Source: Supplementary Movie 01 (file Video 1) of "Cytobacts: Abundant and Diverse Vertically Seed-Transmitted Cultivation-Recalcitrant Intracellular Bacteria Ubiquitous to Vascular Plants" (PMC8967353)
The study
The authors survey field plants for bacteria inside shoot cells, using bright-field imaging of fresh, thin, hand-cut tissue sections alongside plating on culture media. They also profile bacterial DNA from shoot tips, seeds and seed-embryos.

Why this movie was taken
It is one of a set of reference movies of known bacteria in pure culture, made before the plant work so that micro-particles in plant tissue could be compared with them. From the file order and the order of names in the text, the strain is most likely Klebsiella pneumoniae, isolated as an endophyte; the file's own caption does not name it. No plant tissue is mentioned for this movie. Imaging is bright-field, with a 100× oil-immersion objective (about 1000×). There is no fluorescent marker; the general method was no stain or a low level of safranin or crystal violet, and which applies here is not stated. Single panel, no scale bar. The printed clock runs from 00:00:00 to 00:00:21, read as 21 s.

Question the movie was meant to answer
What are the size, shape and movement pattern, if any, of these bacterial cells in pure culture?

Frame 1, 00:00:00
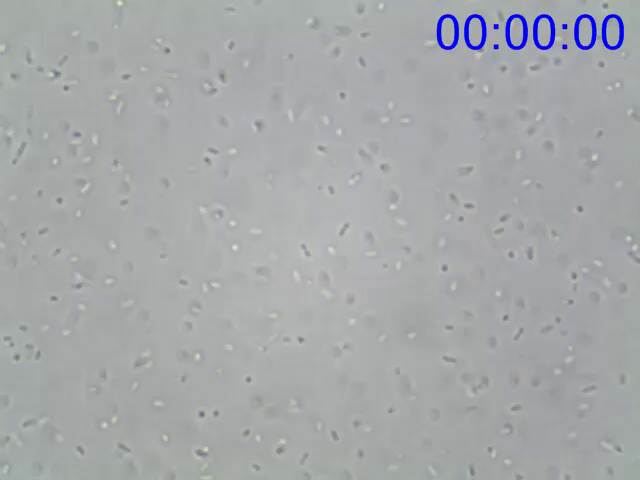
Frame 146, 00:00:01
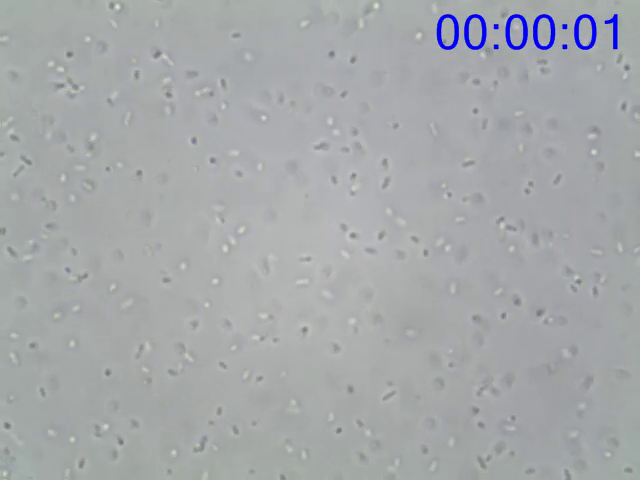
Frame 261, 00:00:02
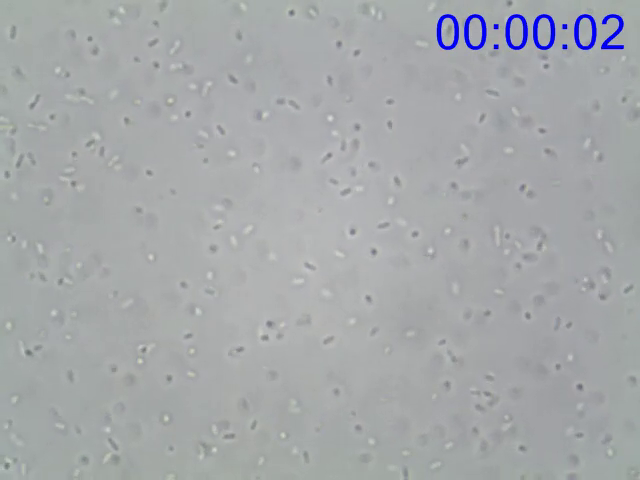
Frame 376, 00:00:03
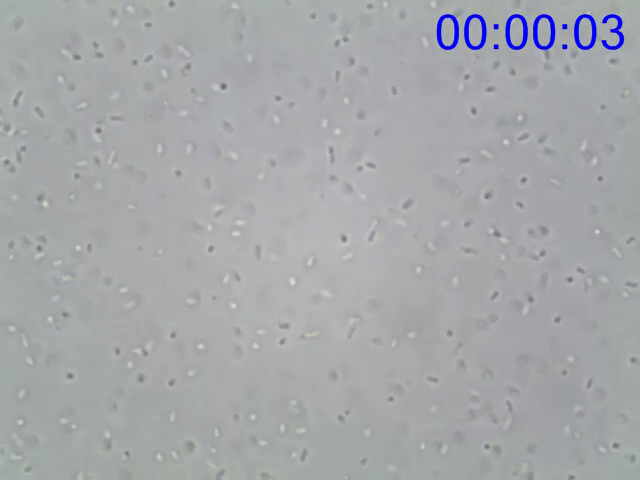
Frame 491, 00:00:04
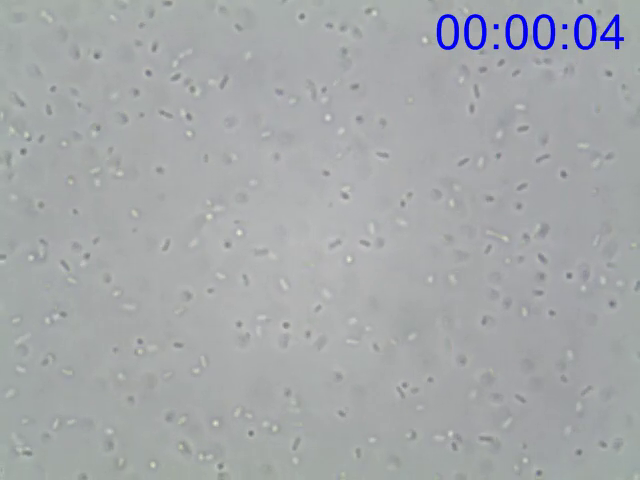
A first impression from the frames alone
A rare minority makes directed runs in a population that otherwise only diffuses. Seen in frames (dense tracking behind the notes; contact sheets are too sparse to link fast cells): about one track in a hundred covers three to five body lengths in about 0.8 s on a nearly straight path while neighbours stay behind. This is beyond the measured Brownian spread and beyond random walks linked in the same way. Established knowledge: Klebsiella generally lacks flagella. Inference: a small motile subpopulation, a motile contaminant, or a strain that is not Klebsiella. Any of these matters, because the movie is meant as a motility reference for particles inside plant cells.

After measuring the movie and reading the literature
A few cells swim while most only jiggle
In a reference movie of a supposedly pure culture, probably of Klebsiella (usually regarded as non-swimming), nearly all cells only jitter randomly, but 18 of 4,756 tracks run steadily in nearly straight lines for about three body lengths or more while their neighbours stay put.

Cause and identity come first as untested: there is no fixed-cell control, second culture, flagellar stain or strain check. What is seen is motion.

A few cells in this reference movie move in a directed way. Almost all rods behave as passive particles: mean squared displacement grows in proportion to time up to about a second, with almost no drift. Yet 24 of 4,756 tracks cover more than 30 px, about three body lengths, in 0.8 s, and 18 of them are nearly straight. Diffusing particles simulated and linked by the same code predict about three, and never exceed 36 px, whereas the movie reaches 60. Because choosing long tracks makes anything look straight, I selected on one 0.4 s interval and tested the next. Cells that had moved over 18 px kept going by about 6-18 px; simulated cells and those in Videos 2 and 3 did not. Dark cells at 15-18 px did not either, so only the far tail is directed.

Frame strips show most of the top 16 runs following one recognisable cell past stationary neighbours; one is ambiguous. Neighbours move by about zero on average, though two runs had one co-moving neighbour, and headings point everywhere. A common current is unlikely. Eight of the 24 runs fall while focus is being moved, and some may be the same cell.

Runners turn faster than other cells, 16 against 8 degrees per 40 ms, as a rotating flagellum would cause, but 7 of 21 turn ordinarily, and body axis does not align with travel. Flagella are therefore inferred. Speeds are 37-75 px/s; with no scale bar, a pixel of about 0.13 micrometre is a guess from cell size, giving perhaps 5-10 micrometres/s.

The same tracking finds no such tail in three other reference movies. The paper calls all four organisms motile, so in these clips the word mostly describes Brownian motion and drift. The absence in Bacillus pumilus also means the tracker's only positive control is synthetic.

The reader's three causes stay open. Klebsiella is usually non-motile, and an endophytic K. variicola is recorded so, but the strain name rests on file order. A misnamed flagellated relative or a contaminant is more likely than a motile K. pneumoniae. The nearest opened precedent is E. albertii, thought non-motile, swimming in 1-95% of cells in dilute media. The kind of behaviour is known; only this measured instance is new. Restreaking and filming clones, fixed cells, sequencing for flagellar genes and electron microscopy would decide.

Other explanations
1. Motile contaminant in a non-motile culture: about 25%. For: runners slightly shorter (9.7 v 11.5 px, p=0.017). Against: they look like small versions of the same rods, and tilt biases length.
2. Rare motile state in a true K. pneumoniae: about 12%. For: the paper calls it motile. Against: opened papers treat Klebsiella as non-motile; no genome or flagellar image for this strain.
3. Current, drift or entrainment: about 2%. Against: neighbours mostly unmoved, isotropic headings; Video 2 drifts about 12 px per 0.8 s and shows no tail after subtraction. For: two runs had one co-moving neighbour.
4. Mislinking plus Brownian tail: about 4% as the whole explanation. Against: simulation, next-interval persistence, frame review. It probably explains about 3 of the 24 and more of the 27-30 px set.
5. Other propulsion or unknown cause: about 7%.

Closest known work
Nearest opened: PMC7003939. Escherichia albertii, generally reported as non-motile, swims in 1-95% of cells in six of 12 strains in dilute aquatic media, with flagella seen by electron microscopy. Same: a swimming fraction, sometimes rare, in an enteric rod called non-motile. Differs: other genus, defined strains, flagella shown. Left as new: only a measured minority of runs in this one clip, with identity unproven.
PMC7048735 (opened): low osmolarity induces E. albertii flagella and raises the swimming fraction; a possible mechanism, untested here.
PMC4173784 (search result only): coexisting motile and non-motile Salmonella tuned by nutrients; known motile species.
PMC4038436 (opened): same group; endophytic Enterobacter cloacae with 'active cell motility'; says Brownian motion is common to most organisms; no fraction in the passages seen.
PMC7912260 (opened): same group; Staphylococcus pasteuri cocci in 'active movement'.
PMC4511632 (opened): endophytic Klebsiella variicola recorded as non-motile.
PMC9630907 (opened): contrasts motile Proteus with Klebsiella.
PMC12199754 (opened): no mention of Klebsiella; no help.
PMC11218385 (abstract only): flagellum-specific phage of Klebsiella aerogenes, implying a flagellated species in the genus.
Polar flagella in a neonatal K. pneumoniae isolate: recalled from memory, searched for and not found; only a lead.

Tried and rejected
Brownian tail with heterogeneous D and the same linker: too small. Local flow and common heading: not supported. Came out against a simple swimming picture: body-axis alignment with travel, mean |cos| 0.67 v 0.64 random; the 15-18 px dark persistence bin, null; 7 of 21 runners with ordinary rotation; rotation rises only from 7 to 11 deg with displacement in random tracks. B. pumilus gave no runs. The first fast-swimmer search recovered only 4 of 40 synthetic runs and its zero is discarded; the repaired one found none, but its synthetic runs are cleaner than real ones.

